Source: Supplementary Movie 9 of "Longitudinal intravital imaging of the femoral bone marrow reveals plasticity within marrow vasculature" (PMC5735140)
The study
The authors build an implant with a small lens, fixed to the mouse femur, so that the same region of deep marrow can be imaged by multi-photon microscopy over months. They use it to follow cells and blood vessels.

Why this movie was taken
It is a comparison recording from another long bone, made without the implant. The tibial marrow of a living CD19:tdRFP mouse was imaged after removing bone cortex. Cells of the B lineage express tdRFP from the late pro-B stage on. Left: B-lineage cells green, vessels labelled by intravenous Qdots red (overlap looks yellow), bone/collagen by second harmonic generation blue. Right: digitally reconstructed and tracked single cells, in cyan or yellow. The paper sorts cells by volume, below 500 µm³ (defined as B cells) or above (defined as plasma cells); cyan marks the smaller ones elsewhere in the paper, so yellow is probably the larger class, but this is not confirmed. Typically one z-stack (70 µm deep) every 30 s; printed clock 0:00 to 29:30, read as min:s. The scale bar length is not known for certain.

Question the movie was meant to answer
How do B-lineage cells of different sizes behave over time in tibial marrow?

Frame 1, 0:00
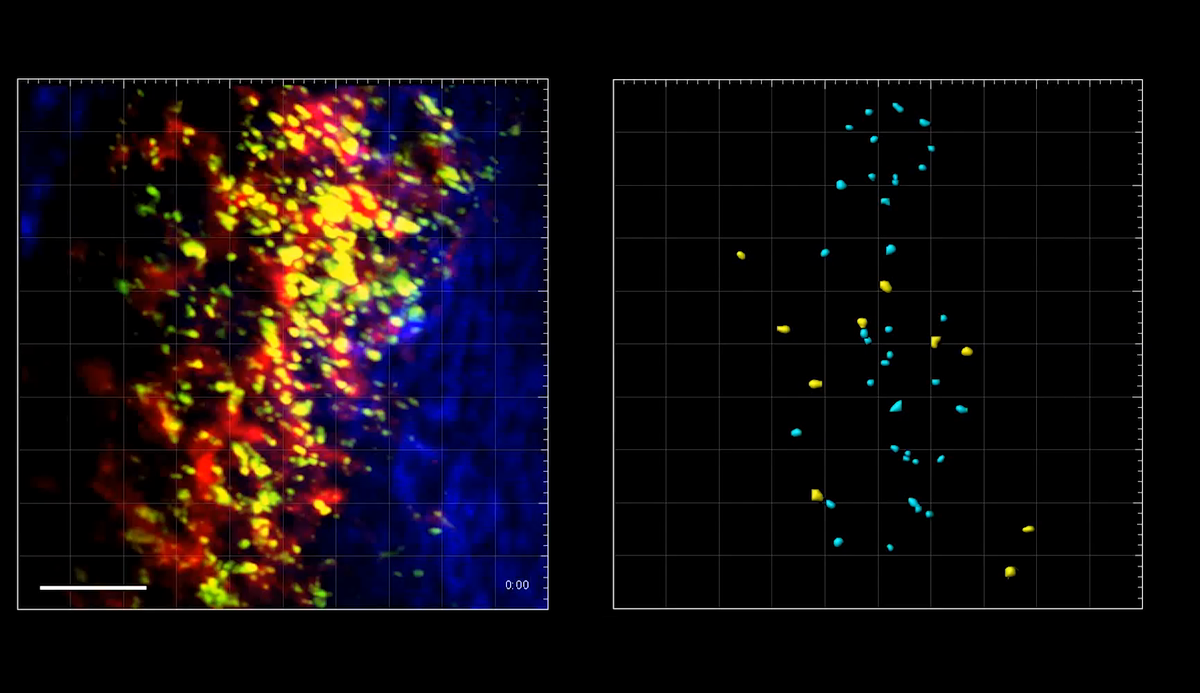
The tibial marrow of this living mouse is a blood-forming tissue enclosed by bone, where B-lineage cells lie among thin-walled sinusoids. In mouse marrow generally, precursors mature beside stromal cells that supply CXCL12 and IL-7. Immature B cells leave through the sinusoids, recirculating B cells pass through, and some plasma cells settle in survival niches for long periods. CD19-driven tdRFP marks the lineage from late pro-B cells onward, so the label alone cannot separate these stages. Cell volume is the stand-in: small cells count as B cells, large ones as plasma cells. The recording asks whether the two classes move differently.

At the start, tdRFP cells crowd a band of marrow beside collagen-rich bone, densest in its upper half and sparser away from the bone. Qdot-filled vessels form broad, irregular, connected channels, as expected of sinusoids, so the marrow still has a blood supply after the cortex was removed. Many cells overlap vessel signal, but stacked depth or tdRFP spilling into the Qdot channel could produce that, so they need not be inside vessels. The reconstruction picks out only some cells: mostly the small class along the band, with fewer, more scattered, presumably large ones. One frame cannot show which are moving.

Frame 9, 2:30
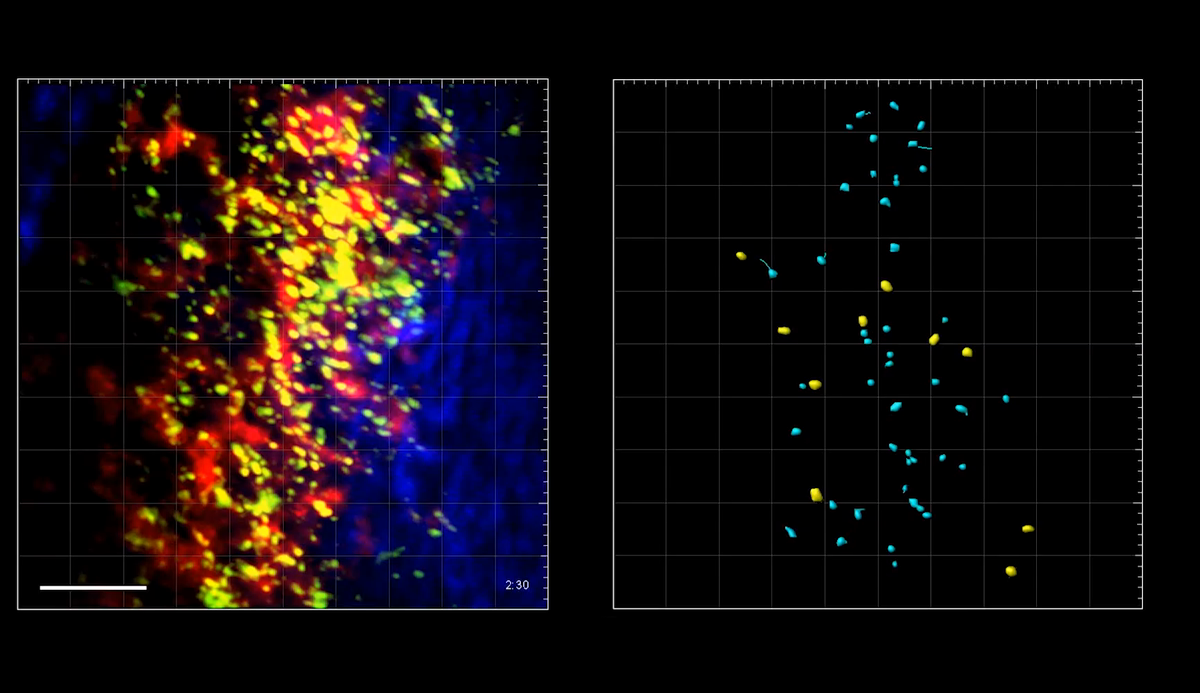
B-lineage cells in this marrow split early into a settled majority and a few small cells that crawl, which fits small cells scanning stroma and vessels while large ones are held in place. Every reconstructed presumed large cell keeps its position, and so do most small ones. One small cell, first picked up at 0:30 near a large cell on the side away from the bone, lingers there until 1:00 and then moves off by about two cell widths by 2:30. Another, near the top of the band, shifts almost as far away from the bone within the first minute and then slows to a creep, and a few more make shorter steps later.

Such stop-and-go displacement suggests active, actin-driven migration, perhaps guided by chemokine; free blood flow would carry a cell out of view between stacks. Neighbours staying still argues against sideways tissue drift. Newly reconstructed small cells may simply have become detectable rather than arrived. Adhesion to niche cells probably holds the large class still, but two and a half minutes cannot establish residence.

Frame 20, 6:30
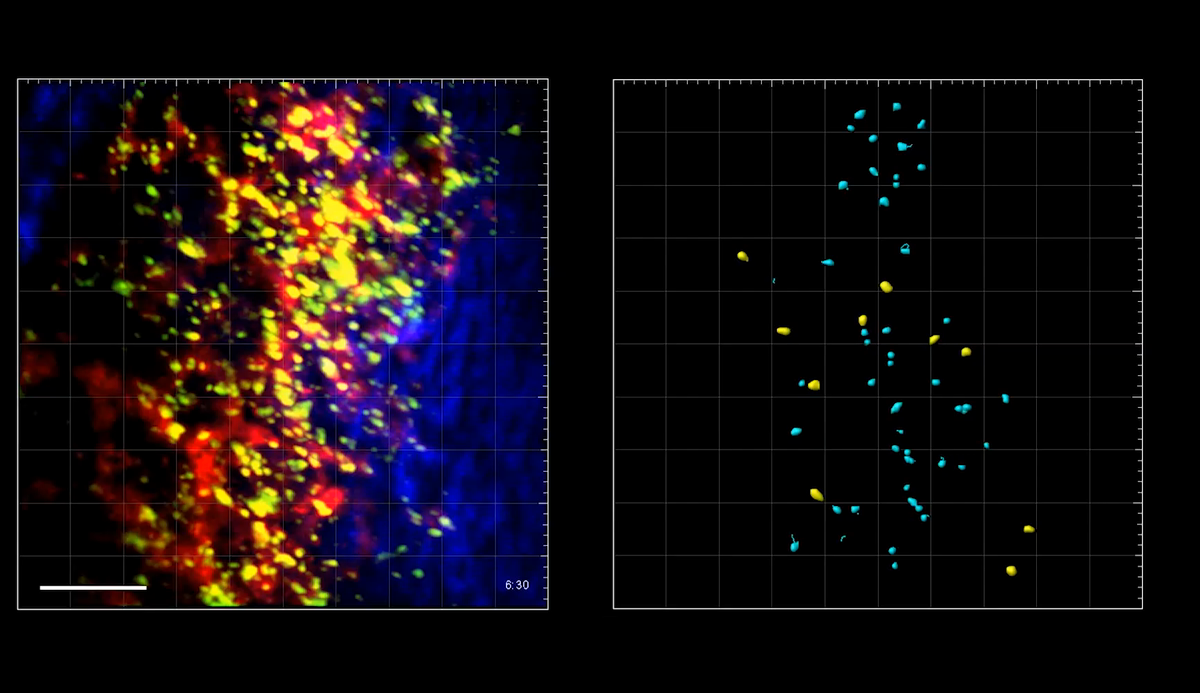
The small B-lineage cells keep switching between short crawls and pauses, while all ten reconstructed presumed large cells hold position, so the two classes now differ over 6:30. The long-track small cell slows to a halt by about 3:30 and drops out of the reconstruction by 4:30; another near the far end of the band is lost by 5:00. They may have moved in depth, entered a vessel, or simply evaded detection; no entry is visible. In the upper half of the band, one small cell steps toward the bone between 3:00 and 4:00, turns along the band by 5:00 and then rests, as expected of local searching. The top-band cell keeps creeping away from the bone without a clear halt.

Qdot signal fades abruptly from one upper vessel patch between 3:30 and 4:00, while it strengthens later in channels lower down, away from the bone. The tdRFP cells around it show no matching jump, so uneven sinusoidal perfusion explains the abrupt loss better than a sudden depth shift, which steady lateral positions alone could not exclude.

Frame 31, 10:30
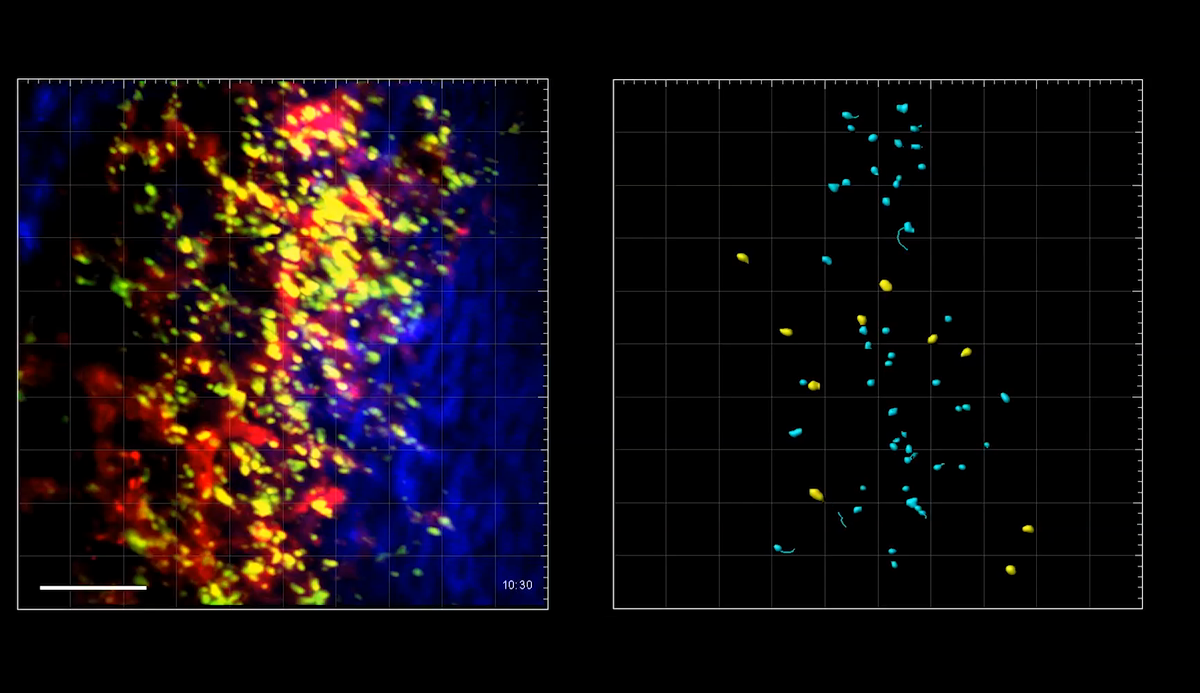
Motility in this marrow stays concentrated in a few small B-lineage cells, which now travel persistently instead of only stepping and pausing. The upper-band cell that stepped toward bone and rested now leaves along the band by 8:00 and curves toward the bone by 10:30, so one cell can switch between pausing and travel. Another at the far end first continues along the marrow axis, then turns away from the bone by 9:00. Turns in different directions, beside steady neighbours, fit cell-steered migration through stroma better than flow or tissue drift. A third small cell shifts by 8:00, slows, and leaves the reconstruction by 10:30, its fate unknown.

All ten presumed plasma cells still hold position, strengthening the case for niche retention.

Qdot signal in the upper sinusoid away from the bone rises to 9:30 and then falls within one stack. Compact Qdot-bright bodies lie near it only at 9:30, and others line the outermost sinusoid at 10:30. These could be labelled blood cells or Qdot aggregates passing through, so these channels may still be perfused, though unevenly. Collagen signal meanwhile spreads gradually into the middle of the band; matrix does not re-form this fast, so the tissue is probably shifting slowly in depth, and slow signal trends need caution.

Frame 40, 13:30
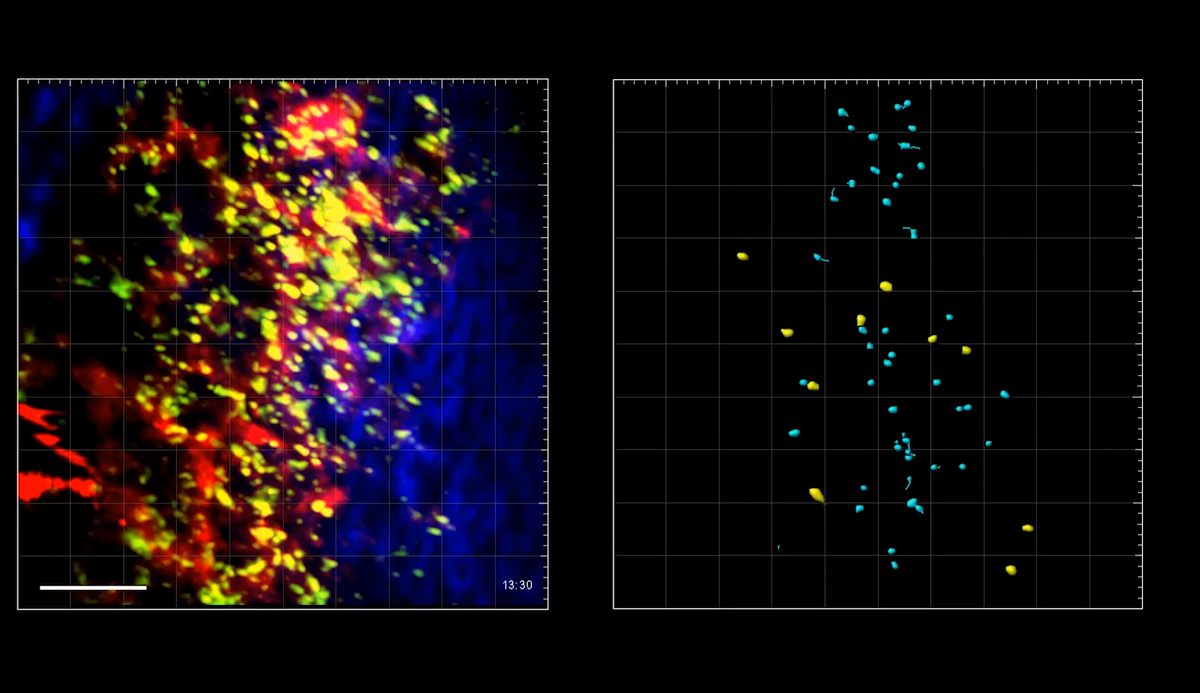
Persistent crawling proves to be a passing phase for these small B-lineage cells: the upper-band cell that curved toward the bone goes a little further by 11:30, then nearly halts. The far-end traveller drops out of the reconstruction by 12:30, fate unknown. Meanwhile other small cells take short steps: one at the top of the band and one between the outermost presumed plasma cell and the band move away from the bone, and another, on the outer side of the upper band, moves along it. Motility thus passes among cells, probably through changing adhesion or local chemokine sensing, rather than marking a fixed migratory subset. All ten presumed plasma cells still hold position.

Qdot signal in the sinusoids away from the bone remains intermittent: compact bright bodies present at 10:30 are gone by 11:00. At 13:30 intense streaks suddenly appear at the marrow edge farthest from the bone. A surge of Qdot-rich blood or aggregates, a leak, or detector saturation could each explain them; one time point cannot decide. The steady large cells argue against general sideways displacement of the tissue.

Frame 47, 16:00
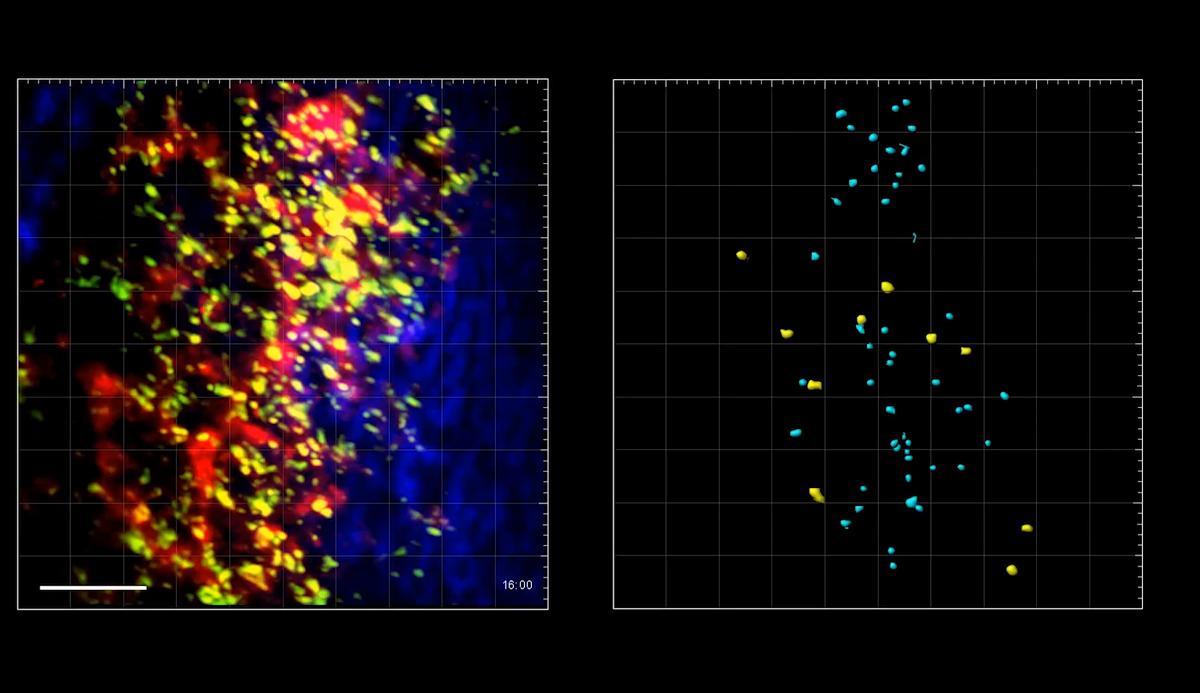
The B-lineage cells enter a quiet phase, with little net displacement in either size class. The track tails behind most recently moving small cells shorten or disappear, as expected if cells pause and keep adjusting their contacts in place. The upper-band traveller creeps slightly along the marrow axis, then leaves the reconstruction by 15:30; no vessel entry is visible. A small cell picked up near the far end from 14:00 barely moves, so it probably became detectable rather than crawling in. All ten presumed plasma cells hold position through this lull, as in the active phases, which fits stable retention.

The Qdot streaks at the marrow edge are gone by 14:00 without residue, which argues against a lasting leak; a brief passage of Qdot-rich material or a detection artefact remains possible. In the sinusoids away from bone, Qdot signal strengthens from about 15:00 in some segments while a neighbouring bright patch dims, which fits locally varying perfusion. A slow depth shift also contributes: collagen signal still gains in the band, and tdRFP cells gradually come into view at the outermost marrow edge without crawling in.

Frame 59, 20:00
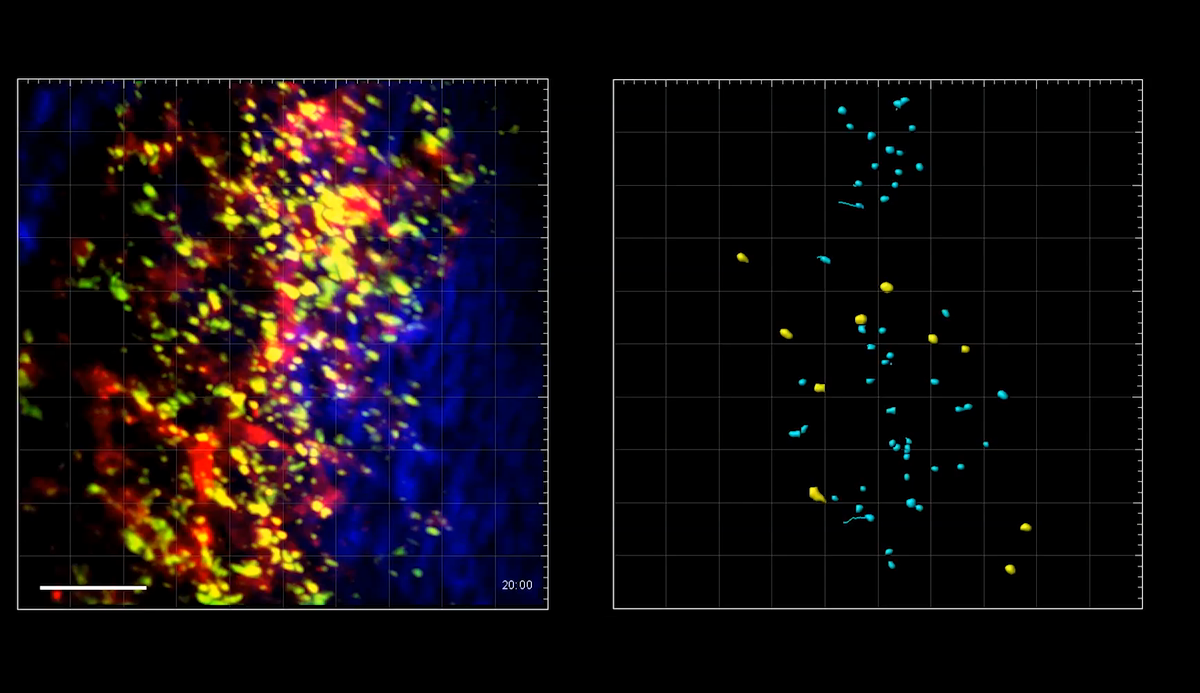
The lull ends: a few small B-lineage cells resume directed crawling while all ten presumed plasma cells stay in place. A small cell on the outer side of the upper band and the one picked up at 14:00 toward its far end are both under way by 17:30, and each moves two to three cell widths toward the bone by 20:00. The upper cell does most of this early and then slows, whereas the far-end cell keeps advancing past a stationary neighbour. A third, between the outermost large cell and the band, takes a shorter step the same way by 19:30. The shared heading could reflect a bone-side chemokine cue such as CXCL12. But the upper cell had earlier crept along the band and the third is going back over ground it left by moving away from bone, so three cells may agree by chance. Small cells newly reconstructed near 19:30 may only have become detectable.

Sinusoids away from bone still fluctuate in Qdot signal, with brief bright bodies in the upper channel at 19:30 that are gone by 20:00. The tdRFP cells around them show no such jump, consistent with intermittent flow or passing aggregates.

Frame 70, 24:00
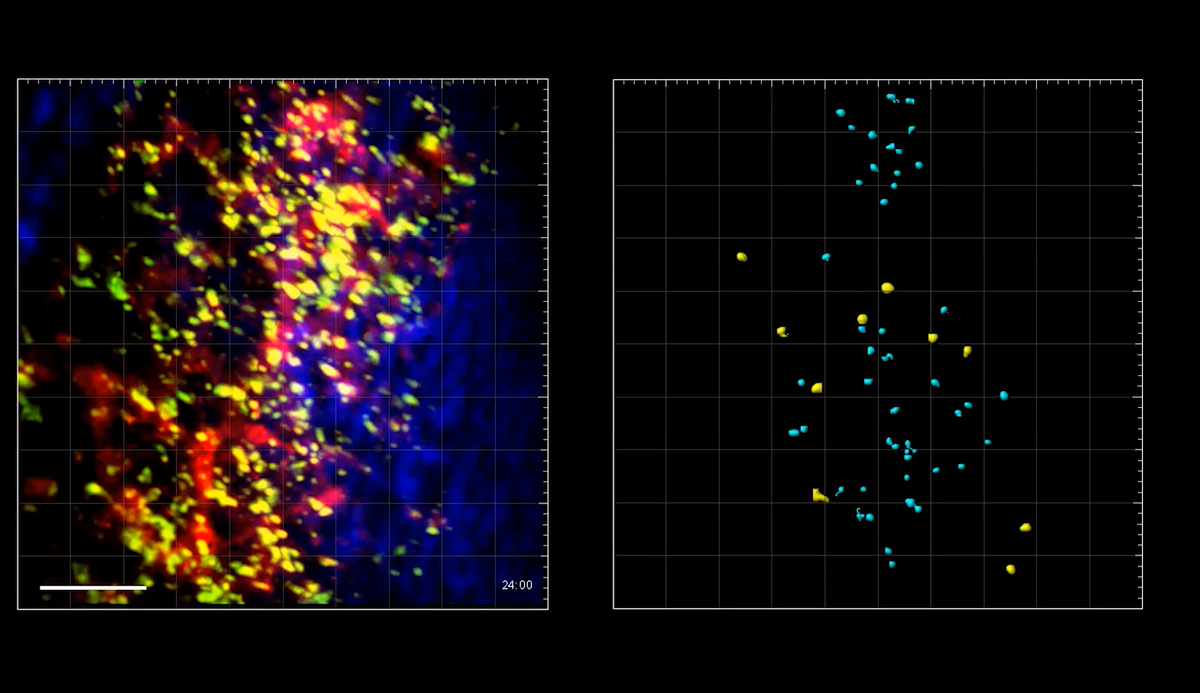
The burst of crawling dies out, and all three small B-lineage cells that headed toward bone stop or leave view within about a minute. The upper-band cell is lost from the reconstruction by 21:00, leaving only a track tail that shortens and vanishes by 24:00; whether it changed depth, entered a vessel or escaped detection is unknown. The far-end traveller stops near its 20:00 position beside a small neighbour, and the third cell settles too. Their halt weakens the idea of a sustained bone-side cue; brief steps ended by renewed adhesion to stroma or neighbouring cells seem likelier. At the top of the band, two touching small cells separate by about a cell width from 21:30.

All ten presumed plasma cells stay put, with only small shifts and changes of outline that could be shape adjustment or segmentation noise.

Qdot signal in the outermost sinusoid dips at about 21:00 and recovers by 22:00, with a brief streak at 21:30, while the broad channel nearer the band stays filled. This again fits locally uneven flow rather than closure of a vessel.

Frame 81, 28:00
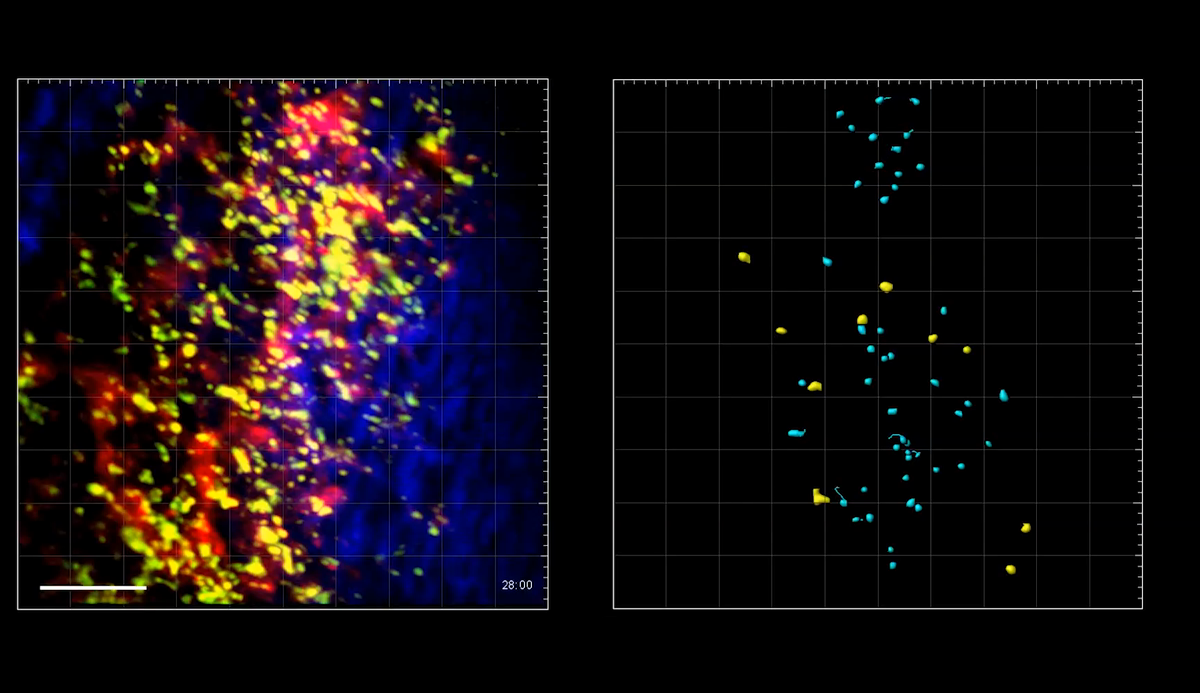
A few small B-lineage cells begin another bout of short, winding crawls while the rest stay anchored. In the lower middle of the band, one leaves its small cluster by 25:30, arcs round by 27:00 and curves back beside neighbours on the bone side. Such a loop fits local searching over stroma better than a pull from one chemokine source. Another turns about beside a presumed plasma cell until about 27:00, then moves off by about two cell widths along the marrow axis by 28:00. At the top of the band, the separating pair draws further apart, one cell moving away from the bone.

All ten presumed plasma cells still hold position, so retention now extends over 28 minutes. The small cell's departure leaves the large cell in place, suggesting the large cell is held independently of that neighbour.

A tdRFP- and Qdot-overlapping body appears between two stacks, 26:00 and 26:30, near an outer sinusoid, beside small tdRFP cells. It is uneven at first and becomes smooth and round by 28:00, when a second, smaller body close to the same vessels has also brightened and rounded. Cells rounding up before division or death, cells rising from depth or cells lodged in a vessel could explain them. Qdot signal in the outermost sinusoid strengthens further, but so do the tdRFP cells around it, so the slow depth shift may contribute as much as perfusion.

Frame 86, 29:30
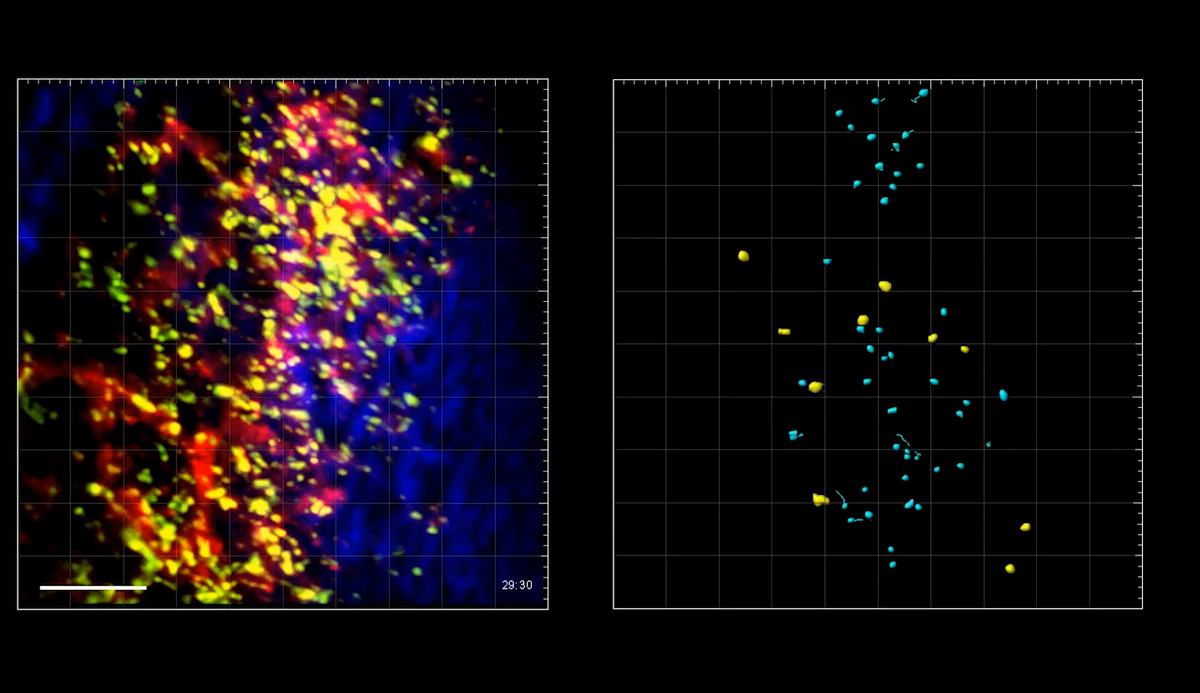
The last crawling bout winds down in the band's lower half, where small B-lineage cells settle back among neighbours. The looping cell goes on about a cell width to its small cluster, and the one that left a presumed plasma cell nearly stops. Near it, another small cell steps away from the bone; at the top of the band, one of the separated pair steps bone-ward only after 29:00. These differing headings favour local search, with adhesion probably ending each step, over one shared cue.

All ten presumed plasma cells finish in place, none having strayed by more than about a cell width. Over 29.5 minutes the classes differ by a motile minority rather than wholesale, since most small cells also stay put. Retention is the likely reason, but months-long residence is untested.

Qdot signal drops in the vessel patch at the band's top by 29:00 while the patch just below it brightens, with no matching jump in tdRFP or collagen, so shifting local perfusion is likelier than a depth change here. Both round overlapping bodies persist, so they were not simply passing through in flow. Collagen signal in the middle of the band stays well above its starting level and tdRFP cells have become more visible in the outer marrow, as expected of tissue that has settled slowly in depth.

